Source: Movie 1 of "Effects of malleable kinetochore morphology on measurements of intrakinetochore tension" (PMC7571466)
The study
The authors measure distances between inner and outer kinetochore proteins in human RPE1 cells and in Indian muntjac cells, whose kinetochores are much longer, with and without drugs that act on microtubules.

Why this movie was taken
It is part of a comparison of how the two cell types respond to prolonged Taxol, a drug that suppresses microtubule dynamics; a companion movie shows muntjac cells under the same conditions. Here the cells are hTERT-immortalised human RPE1. Taxol (5 µM) was added 30 min before filming, and there is no untreated panel. Single panel, phase contrast, 10× objective, 37°C; no fluorescent marker is shown. Cells that enter mitosis are recognised by their round shape. The green clock reads hours:minutes, from 00:00 to 48:00. Images were captured every 2 min according to the methods, although many frames in the file appear to be repeats. Scale bar 50 µm. The file was matched to this movie by its name and order; the frames do not name the cell line.

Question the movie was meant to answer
How do RPE1 cells behave over two days in Taxol, and what becomes of any that enter mitosis?

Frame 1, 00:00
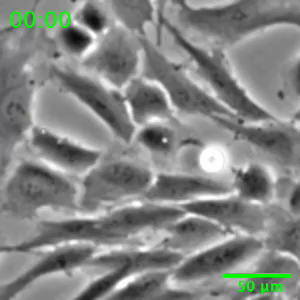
Nearly all of these RPE1 cells are in interphase, spread flat and gripping the substrate. They form a nearly confluent sheet with a few cell-free gaps, many cells are spindle-shaped and aligned with their neighbours, and several show a nucleus with dark nucleoli, which are lost in mitosis. Half an hour of Taxol has therefore not made the population round up or detach, as expected, since adhesion and spread shape rest largely on actin and focal adhesions.

One cell near the centre is a phase-bright sphere about 20 µm across. It is probably mitotic, because cells entering division loosen their adhesions and stiffen their cortex into a ball, but a dying or detached cell could look similar, and chromosomes are not resolved here. Two small, compact cells side by side may be recent daughters, though their division was not filmed.

Normally, kinetochores capture dynamic spindle microtubules, the spindle assembly checkpoint is satisfied, and a cell divides and respreads within about an hour. Taxol binds and stabilises microtubules, so attachments form poorly and the checkpoint holds cyclin B high. In other work, arrested cells either die or slip out of mitosis undivided, often becoming multinucleate. The movie asks how long rounding lasts in RPE1 and which fate follows.

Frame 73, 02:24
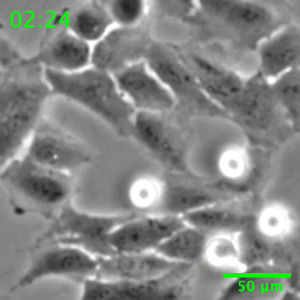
Interphase cells are entering mitosis under Taxol, and none has divided or respread. A cell left of the original sphere was flat with a visible nucleus at 00:24, had contracted into a thick, dark body by 00:48, and was a bright ball by 01:12. Two more, toward the lower right, thickened by about 02:00; by 02:24 one is a sphere and the other is still pulling in. Probably CDK1-cyclin B activity dismantles focal adhesions while cortical actomyosin tension and osmotic pressure round the cell, steps that do not need dynamic microtubules.

The first sphere has stayed round for the full 2 h 24 min, longer than a normal RPE1 mitosis, which suggests checkpoint arrest, although a dead cell remains possible. The second has held for over an hour. Both outlines are smooth, without blebbing.

The compact pair has flattened, with nuclei now visible, supporting recent daughters. Several spindle-shaped cells have become broader, possibly because Taxol weakens microtubule-guided polarity.

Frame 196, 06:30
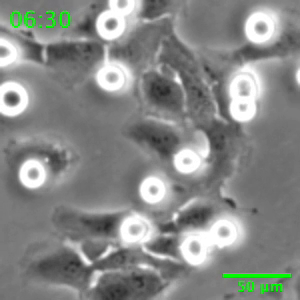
The RPE1 cells keep entering mitosis and none visibly leaves it, so arrested cells accumulate: four round or rounding cells have become about fifteen. Most go from flat to ball within roughly 40 minutes, like the cell near the upper centre that was drawing in its edges at 05:42 and is a sphere now, so Taxol leaves mitotic entry working. The steady, one-by-one entries fit an unsynchronised population being trapped at the spindle checkpoint.

One long cell in the lower centre rounded less cleanly. It recoiled at 03:30 into two lobes joined by a thin neck; the larger became a sphere by about 05:00 while the smaller stayed a dark, low blob beside it. It was flat minutes earlier, so this is probably uneven retraction rather than division.

The original sphere has stayed round for 6.5 hours and its left neighbour for over five, strengthening the case for arrest. The touching pair at upper right is probably two arrested neighbours, not daughters: a sphere that rounded at about 02:12 drifted there, and a flat cell beside it then contracted.

As rounded cells give up their footprint, the sheet opens wide gaps. Spheres shift position, presumably because only weak adhesions and retraction fibres hold them.

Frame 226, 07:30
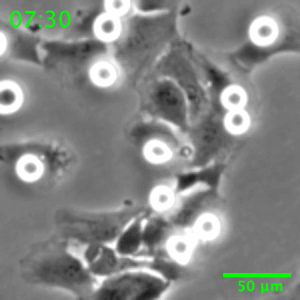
An RPE1 cell in the lower cluster has apparently left mitosis, the first clear change of fate among the rounded cells. It was a smooth sphere at 06:48, a mass of large bulges at 07:00, and gone by 07:12, when dark, lower-lying cells occupied its place. Such a brief storm fits mitotic slippage: as cyclin B falls, RhoA-driven cortical contraction resumes without a well-organised spindle to position it, so the cell blebs and then re-adheres. Apoptotic blebbing remains possible, but no shrunken, bright corpse is left behind.

Compact bodies sit side by side there by 07:30. They may be lobes or daughters of this cell, but a small dark neighbour was already present, so division is not established.

One nearby sphere became distorted and then rounded again, so cortical deformation need not mean exit. Most other spheres stay smooth and round, consistent with continued arrest. A spread cell has contracted into a dark, angular body, perhaps entering mitosis.

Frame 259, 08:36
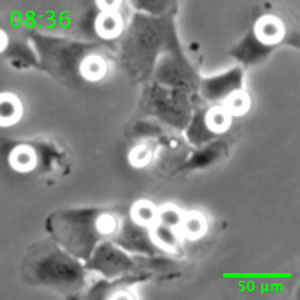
The lower cluster shows two opposite behaviours: RPE1 cells still enter mitosis, while the earlier exit now looks less clean. A flat cell between two spheres contracted from about 07:42 and is now a ball among them. A large dark cell at the bottom edge also rounded up. The sphere beside the first has become elongated, perhaps from crowding or the start of exit.

Of the two compact bodies, one has apparently flattened. In the other's place a pale, grainy round body appeared by 07:42, then turned into a uniformly bright ball without the dark centre of its arrested neighbours. It may be a dying cell or a detached lobe, so my slippage reading of the blebbing cell is weaker, and death is again possible.

The angular body was probably not entering mitosis: it tore free from the cluster, shrank to thin strands and respread with a tapering tail, consistent with actomyosin recoil and renewed adhesion. Most other spheres remain round.

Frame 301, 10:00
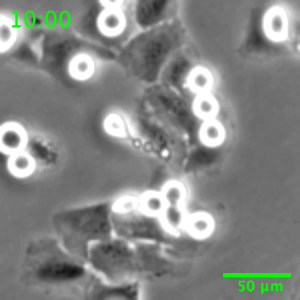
Arrest still dominates: RPE1 cells go on entering mitosis, and no sphere that can be followed through this interval divides or respreads. The dark cell above the upper-right pair pulled in by 09:00 and was a smooth ball by about 09:48, making a row of three. A cell at the top edge has become thicker and darker, perhaps starting to round.

The original sphere, round since the start and slanted by 08:36, has drawn away from its neighbours into a teardrop, trailing a thin strand that was beaded by 09:48. Probably retreating cytoplasm left a membrane tether that pearled under tension. Apoptotic monocytes elsewhere make beaded protrusions too (PMC4490561), but a long-arrested cell dragging a retraction fibre would look similar, and no fragmentation is visible.

The uniformly bright ball in the lower cluster became lumpy, then oval, without spreading; its changing shape argues against an inert corpse but does not settle its fate. The upper-right corner sphere has elongated, possibly through cortical deformation. The cell that tore free has withdrawn its tail.

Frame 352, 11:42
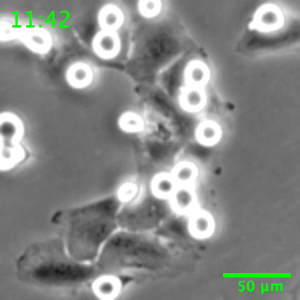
Rounded RPE1 cells remain trapped, and new ones still join them. The thickened cell at the top edge was indeed entering mitosis: it drew in its borders by 10:18 and was a sphere by 10:54. A sphere also appeared at the bottom edge by 11:42, probably the partly hidden cell there.

Beside the left pair, the small dark, spread neighbour contracted from 11:18 into a compact triangle, and by 11:42 it was drawn against the lower sphere, leaving a short point behind. The lower sphere had stayed intact, so its newly angular, lumpy outline is probably a third cell rounding against it rather than an exit.

Two suspected exits have reversed. The elongated spheres at upper right and in the lower cluster are round again, the first carrying only a small bleb, so crowding and cortical contraction probably bent them while arrest held.

The teardrop-shaped original sphere has reeled in its beaded strand and now sits, compact and oval, against its flat neighbour. Neither it nor the uniformly bright ball has spread or fragmented. An elongated bright body appeared at the upper left from about 11:30, either starting to leave mitosis or overlapping a neighbour.

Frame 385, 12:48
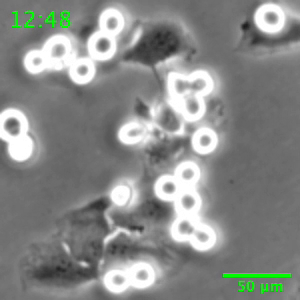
RPE1 cells are still entering mitosis at several sites, and none has respread as an interphase cell. The third cell of the left pair finished pulling in by about 12:00. It and the lower sphere now form one uniformly bright mass, probably because two thick, refractile cells overlap, so the lost dark centre is no sign of death.

The elongated upper-left cell began blebbing by 12:12 and carries a cluster of small blebs, showing strong cortical contraction that fits either early apoptosis or abnormal exit.

Beside three existing spheres (upper right, lower right, bottom), a second rounded body has appeared. At the upper and lower right a flat neighbour visibly contracted there at about 12:18-12:30, so these are new mitotic entries. At the bottom, two lobes appeared by 12:06 and separated by 12:30; another rounding neighbour is likelier than splitting, because neither sphere looks much smaller, but cytokinesis-like division is not excluded.

A spindle-shaped central cell thinned, then recoiled into a compact body by 12:48. The flat cell above has contracted and darkened, keeping a thin strand, perhaps beginning to round.

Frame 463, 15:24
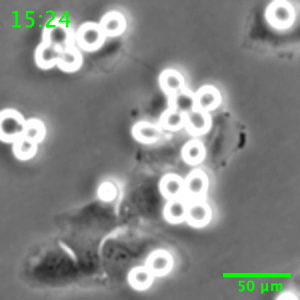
An RPE1 cell has slipped out of mitosis without visible division, the clearest case so far. The single sphere right of centre can be followed from its rounding at about 02:12; it stayed smooth until 14:24, blebbed violently at 14:30, and sent out a dark, ruffling lamella by 14:36. By 15:00 a thin, flat cell lay beside its former site, with no matching pair of daughters. After roughly 12 hours of arrest, falling cyclin B would let adhesions rebuild and actin push out a lamella, although the nucleus, and so any multinucleation, is not resolved.

The uniformly bright mass of the left pair became two-lobed by 14:18 and resolved into two dark-centred spheres by 14:48, as expected if two overlapping arrested cells moved apart. The upper-left blebbing also subsided, leaving smooth spheres, so blebbing alone does not mean exit.

Mitotic entry continues. The recoiled central cell was spherical by 13:42; the flat cell above arched, detached after 14:36, and rounded by 15:24, trailing a thin retraction fibre. Most other spheres, including the oval original one, remain apparently arrested.

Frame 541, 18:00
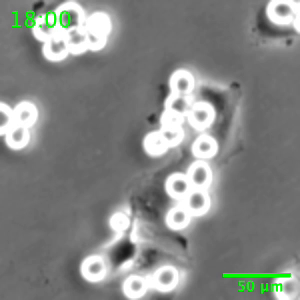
Mitotic entry continues to empty the RPE1 sheet, while arrested cells bleb without clearly finishing an exit. The large flat cell at the lower left thickened by 16:42, recoiled by 17:06 and was a ball by 17:36. The flat cell above it was still spread at 17:48 and had contracted into a dark body by 18:00, perhaps beginning to round. It dragged along the uniformly bright ball, which had barely moved for hours, so the two are probably attached.

In the upper cluster, a sphere on the right became lobed at 16:42 and faded by 17:12, and dark ruffles appeared nearby. It may have slipped onto the substrate, although the spread cell already there could make those ruffles. The oval original sphere kept a dark centre until 16:48, nearly 17 hours of rounding, then deformed and became uniformly bright in the crowd. A similar storm in the upper-left group at 17:06 left lumpy bodies, and the thin cell beside that group is gone, probably drawn up among the spheres.

The cell that slipped out at 14:30 remains spread, with shifting dark ruffles along its edge. Such actin-driven protrusion shows a living, re-adhered cell. The group of four spheres stays smoothly round.

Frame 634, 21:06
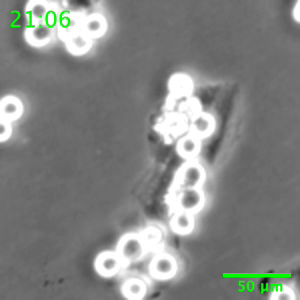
Two long-arrested RPE1 cells are blebbing far longer than any before them, and their fate is open. A sphere at the left of the upper cluster, probably the original one, was smooth at 19:18 and broken into bright beads by 19:24. The left member of the smooth group of four followed at 19:36; it is the original sphere's left neighbour, followable since it rounded at about 01:12, so it stayed round for roughly 18 hours. The beads have persisted for about 1.5 hours in both, whereas the earlier slipping cell put out a lamella within minutes.

Persistent blebbing fits apoptosis, in which caspase-activated ROCK drives actomyosin contraction; in Taxol-arrested cancer cells, decay of the survival factor MCL1 acts as a timer for death in mitosis (PMC4868679). Slow exit from mitosis would also release cortical contraction, and neither cell has condensed into a clear corpse or spread.

Neighbouring spheres remain intact, so changes come cell by cell. Mitotic entry continues: the contracted dark body at lower left is now a sphere. The slipped cell still spreads and ruffles. The topmost cluster sphere has just lost its dark centre, perhaps an early change of state.

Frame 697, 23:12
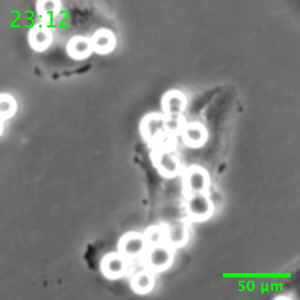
RPE1 cells that have left rounding, or never rounded, are now spreading thin lamellae beneath the arrested spheres. Dark ruffles appear around the lower cluster from 21:30 and form an arc below the upper-left group by 23:12, shifting from frame to frame as actin protrusions fold back. Upper left, one bright body is lost from the group while a broad, textured flat cell becomes visible from about 22:00, perhaps a slipped cell respreading, though a cell moving in from the edge is possible.

The two persistently blebbing cells have taken different courses. Beside the group of four, the beads smoothed into a narrow rim and were gone by about 22:30, leaving flat, ruffling cytoplasm and no visible corpse; that suggests slippage, although a flat cell already lay there and detachment is possible. In the upper cluster, a smooth lobe with a dark centre stands in the beads' place, so that cell has probably rounded up again.

The topmost sphere regained its dark centre, so no lasting change occurred there. The bottom sphere of the four moved into the lower cluster, perhaps carried by spread cells underneath. Most other spheres stay round, and no new entry is clear, as few flat cells remain.

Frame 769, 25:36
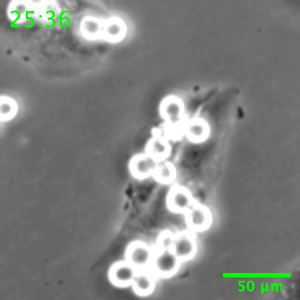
RPE1 cells that are flat are taking back substrate while the arrested spheres ride above them, so spreading and arrest coexist. In the upper-left group, the ruffling arc gives way by 24:24 to a broad, smooth-edged lamella around grainy cytoplasm, supporting a living, well-adhered cell; whether it slipped from mitosis or migrated in remains uncertain. Between the two large clusters, flat cytoplasm becomes more distinct and sends a long extension toward the lower left by 25:36. Actin-driven protrusion and new adhesions would explain this. Its traction may also be shifting the spheres, which change places without spreading.

In the upper cluster, a uniformly bright ball held until 24:48, then broke into blebs by 25:12. Small beads, an irregular bright mass and a dark-centred sphere remain there, so apoptosis, slippage and transient blebbing are all possible. The pale right-hand sphere of the lower cluster deformed, then rounded with a dark centre, again showing that deformation need not mean exit. No division or clear new entry is visible.

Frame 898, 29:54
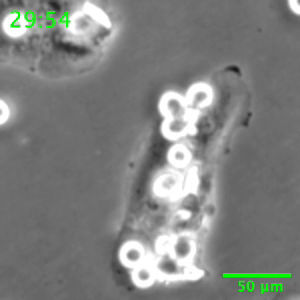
Several arrested RPE1 cells now leave the rounded state within about three hours, more together than before, and most look as if they are dying. In the pair between the two clusters, the upper cell bursts into blebs by 27:00, then condenses by 27:42 into an angular, uniformly bright body. Its partner loses its dark centre by 27:48 and breaks up by 28:06, leaving grainy cytoplasm, rounded dark bodies and a small bright remnant by 29:12. One upper-left sphere at 27:42 and a cell at the lower cluster's edge at 28:30 also bleb and end as bright wedges.

The slipping cell at 14:30 sent out a ruffling lamella within minutes of blebbing. None of these cells does so; they shrink and become more refractile, which fits apoptotic condensation better than re-adhesion, although corners pulled out against neighbours mean attachment persists and slippage is not excluded.

The left sphere of the upper cluster changes differently: it turns pale with a fringe by 28:30 without blebbing, but a grey centre is visible again by 29:54, so it was probably lifted out of focus rather than leaving mitosis.

The spread cells beneath keep ruffling, notably at the upper tip, and their lower-left extension has retracted. No paired daughters can be identified.

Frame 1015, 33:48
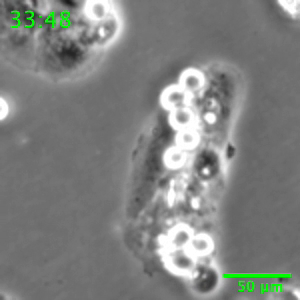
The condensed RPE1 cells are now dying outright. The wedge at the lower edge stayed bright and pulled out a point at 31:54; between 33:12 and 33:24 it abruptly lost its brightness and swelled into a smooth, dark sphere about 20 µm across holding a few bright granules. The angular body beside the chain did the same from 32:00, a dark round body growing around one bright spot until about 33:00. The upper-left wedge became lumpy at 31:54 and then a pale, swollen, grainy body with a bright spot.

A cell turns dark in phase contrast when it takes up water and loses its dense contents, so the membrane has probably failed. Apoptotic cells that are not cleared pass into such a secondary necrosis, with cytoplasmic swelling and membrane damage (PMC5216131). Slippage would instead spread a thin lamella, and none appears here.

A uniformly bright ball left the lower cluster by 31:12, pulled out a thin tether, broke into lumps by 32:36 and is now slender fragments among grainy cytoplasm, another probable death. The lower-left sphere has been beaded since 31:36. Five spheres with dark centres still form a chain above, so arrest persists beside death, and no cell divides.

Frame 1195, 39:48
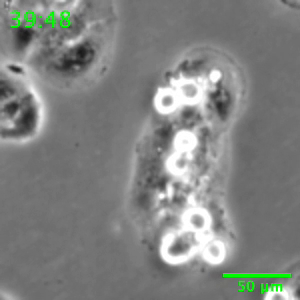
One more arrested RPE1 cell slips while the dead cells collapse. At the left edge, a smooth sphere blebbed at 37:30-37:42 and by 37:54 was pushing out a dark, angular lamella on its free side; the lamella widened as the blebs were drawn in, and a broad, flat-edged cell with several dark patches occupies the site by 39:48. This repeats the rapid blebbing-to-ruffling exit at 14:30, and no daughter pair appears, so slippage is likely, although a dark neighbour lies behind it. The patches may be nuclear lobes, which phase contrast cannot establish.

The two dark, swollen bodies break down instead of spreading. The lower-edge one kept a smooth outline to 34:36, broke into granular pieces by 35:12 and was lost beneath its neighbours by about 36:48. The one beside the spheres shrank around its bright spot from about 35:18 and was gone by 38:42. Neither grew a lamella, as expected of ruptured cells being flattened or cleared by the living sheet.

In the upper cluster, the top sphere burst into blebs at 37:18. Two dark-centred spheres and small beads remain where there were three, so that cell slipped or is dying. The spread cells keep ruffling, and their upper lamella has broadened. The lower three spheres deform but remain raised.

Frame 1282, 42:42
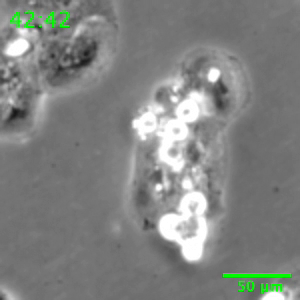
Another long-rounded RPE1 cell has probably died, while its neighbours begin to change. The beads in the upper cluster gathered into a compact, uniformly bright body by 40:48; it lost its brightness after 41:18 and by 42:00 was a dark, rounded mound with a few bright specks. This repeats the blebbing, condensation and dark swelling of the cells that ruptured at 32:00-33:24, and no lamella spreads from it, so death with membrane failure is likelier than slippage for the cell that blebbed at 37:18. The left sphere beside it stayed smooth until 42:30 but was covered in blebs by 42:42, so exit or apoptosis has just begun there.

The lower three cells drew together after 41:42 into a lobed mass. The flat lamella around them withdrew at the same time, so its retraction may be squeezing them, although cortical contraction before exit is also possible.

The left-edge cell lost its thick, bright border and spread thinner by 41:18, supporting its slippage. A compact bright body has appeared above it, perhaps a dying cell or one rounding up. No division is visible.

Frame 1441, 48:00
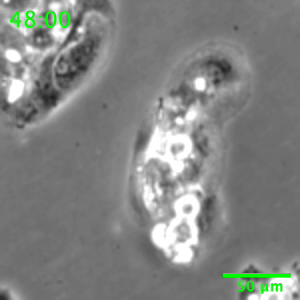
The upper RPE1 cluster loses more arrested cells. The one that began blebbing at 42:42 condensed, pulled out a corner by 43:36, became a bright rod by 44:30 and was drawn out to some 45 µm along the sheet's edge by 45:12, later thickening into a wedge. Renewed adhesion after slippage could stretch it, but it stays refractile and sends out no lamella, so a dying cell pulled by its living neighbours fits as well.

The lowest chain sphere blebbed by 44:12 and the next by about 45:00. By 46:00 dark, mottled round bodies lay among the bright fragments, resembling the earlier ruptured cells, so death is likely for at least one. The last clear sphere put out short blebs from about 45:36, yet has a dark centre at 48:00.

The lower group resolves into four smooth bodies, not three, so the lobed mass was not the start of collective exit. The lowest began blebbing at about 47:48.

Over two days, Taxol let RPE1 cells enter mitosis and held many round for many hours. They then left one by one without visible division: a few respread, others condensed, swelled and burst, and a few remain round. Multinucleation stays unproven without a DNA marker.

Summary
RPE1 cells keep entering mitosis in Taxol because CDK1-cyclin B and actomyosin can round a cell without dynamic microtubules. Stabilised microtubules should attach poorly to kinetochores, so the checkpoint probably holds cyclin B high. At 00:00 nearly all cells were flat, with one sphere. About fifteen were round or rounding by 06:30, and spheres dominated by 18:00, when the sheet had collapsed into islands. Three cells can be followed: the original sphere stayed round for nearly 17 hours or more, its left neighbour for about 18 hours (01:12 to 19:36) and another for about 12 hours (02:12 to 14:30), far longer than a normal division.

Exits were asynchronous and took two forms. At 14:30 and 37:42 a sphere blebbed, sent out a ruffling lamella within about 10 minutes and respread as one flat cell, which fits slippage. From 27:00 onward, others blebbed, condensed into bright angular bodies and hours later swelled into dark, round bodies that broke down (32:00 to 38:42; again at 42:00), which fits death with membrane rupture. At 48:00 broad, ruffling cells remained beside bright remnants and a few spheres. I saw no clear normal division, though crowding could have hidden one.

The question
The movie answers it in part. Flat cells round up (00:00 to 18:00), stay round for many hours, and are far fewer by 48:00. Both slippage and death follow. Death is well supported late: the lower-edge wedge turned from bright to a dark, swollen sphere between 33:12 and 33:24. In the companion muntjac movie, bright spheres made the same change within about 12 minutes and then lay unspread to the end. Slippage is well supported for two cells; other work found fragmented nuclei and little annexin V staining in hTERT-RPE cells after 38 hours of antimitotic drugs including Taxol, at a lower dose (PMC2834648). Crowding and cells leaving the field prevent reliable fate counts, and a cell that condensed could have left mitosis shortly before dying. Without a DNA marker or an untreated panel, multinucleation and Taxol's specific contribution remain unproven.

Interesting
1. Blebbing did not predict fate, but what followed did: some cells became smooth again (upper-left group by 15:24), some spread a lamella within minutes, and some condensed and later burst. Blebbing may report cortical contraction released as CDK1 activity falls or caspases activate ROCK. I am fairly sure of the pattern and unsure of the cause. A cyclin B1 reporter with a caspase sensor, a membrane-impermeant dye and a DNA marker would separate these.

2. Spread cells kept ruffling and built broad lamellae after many hours in Taxol (29:54, 48:00), so protrusion probably needs little microtubule turnover. The ruffling is clear, but whether most of these cells slipped or never entered mitosis is unknown. FUCCI and lineage tracking would tell, and inhibiting Rac or Arp2/3 would test the mechanism.

3. Round cells stayed bundled and shifted with the flat cells (18:00 to 48:00), and burst cells disappeared into the living sheet within hours (33:48 to 38:42). Retained junctions or retraction fibres may let spread cells pull the spheres, and neighbours may cover or engulf the dead. The bundling and disappearance are clear; the causes are guesses. Compare isolated with crowded cells on micropatterns, and label the dying cells to see whether neighbours take them up.

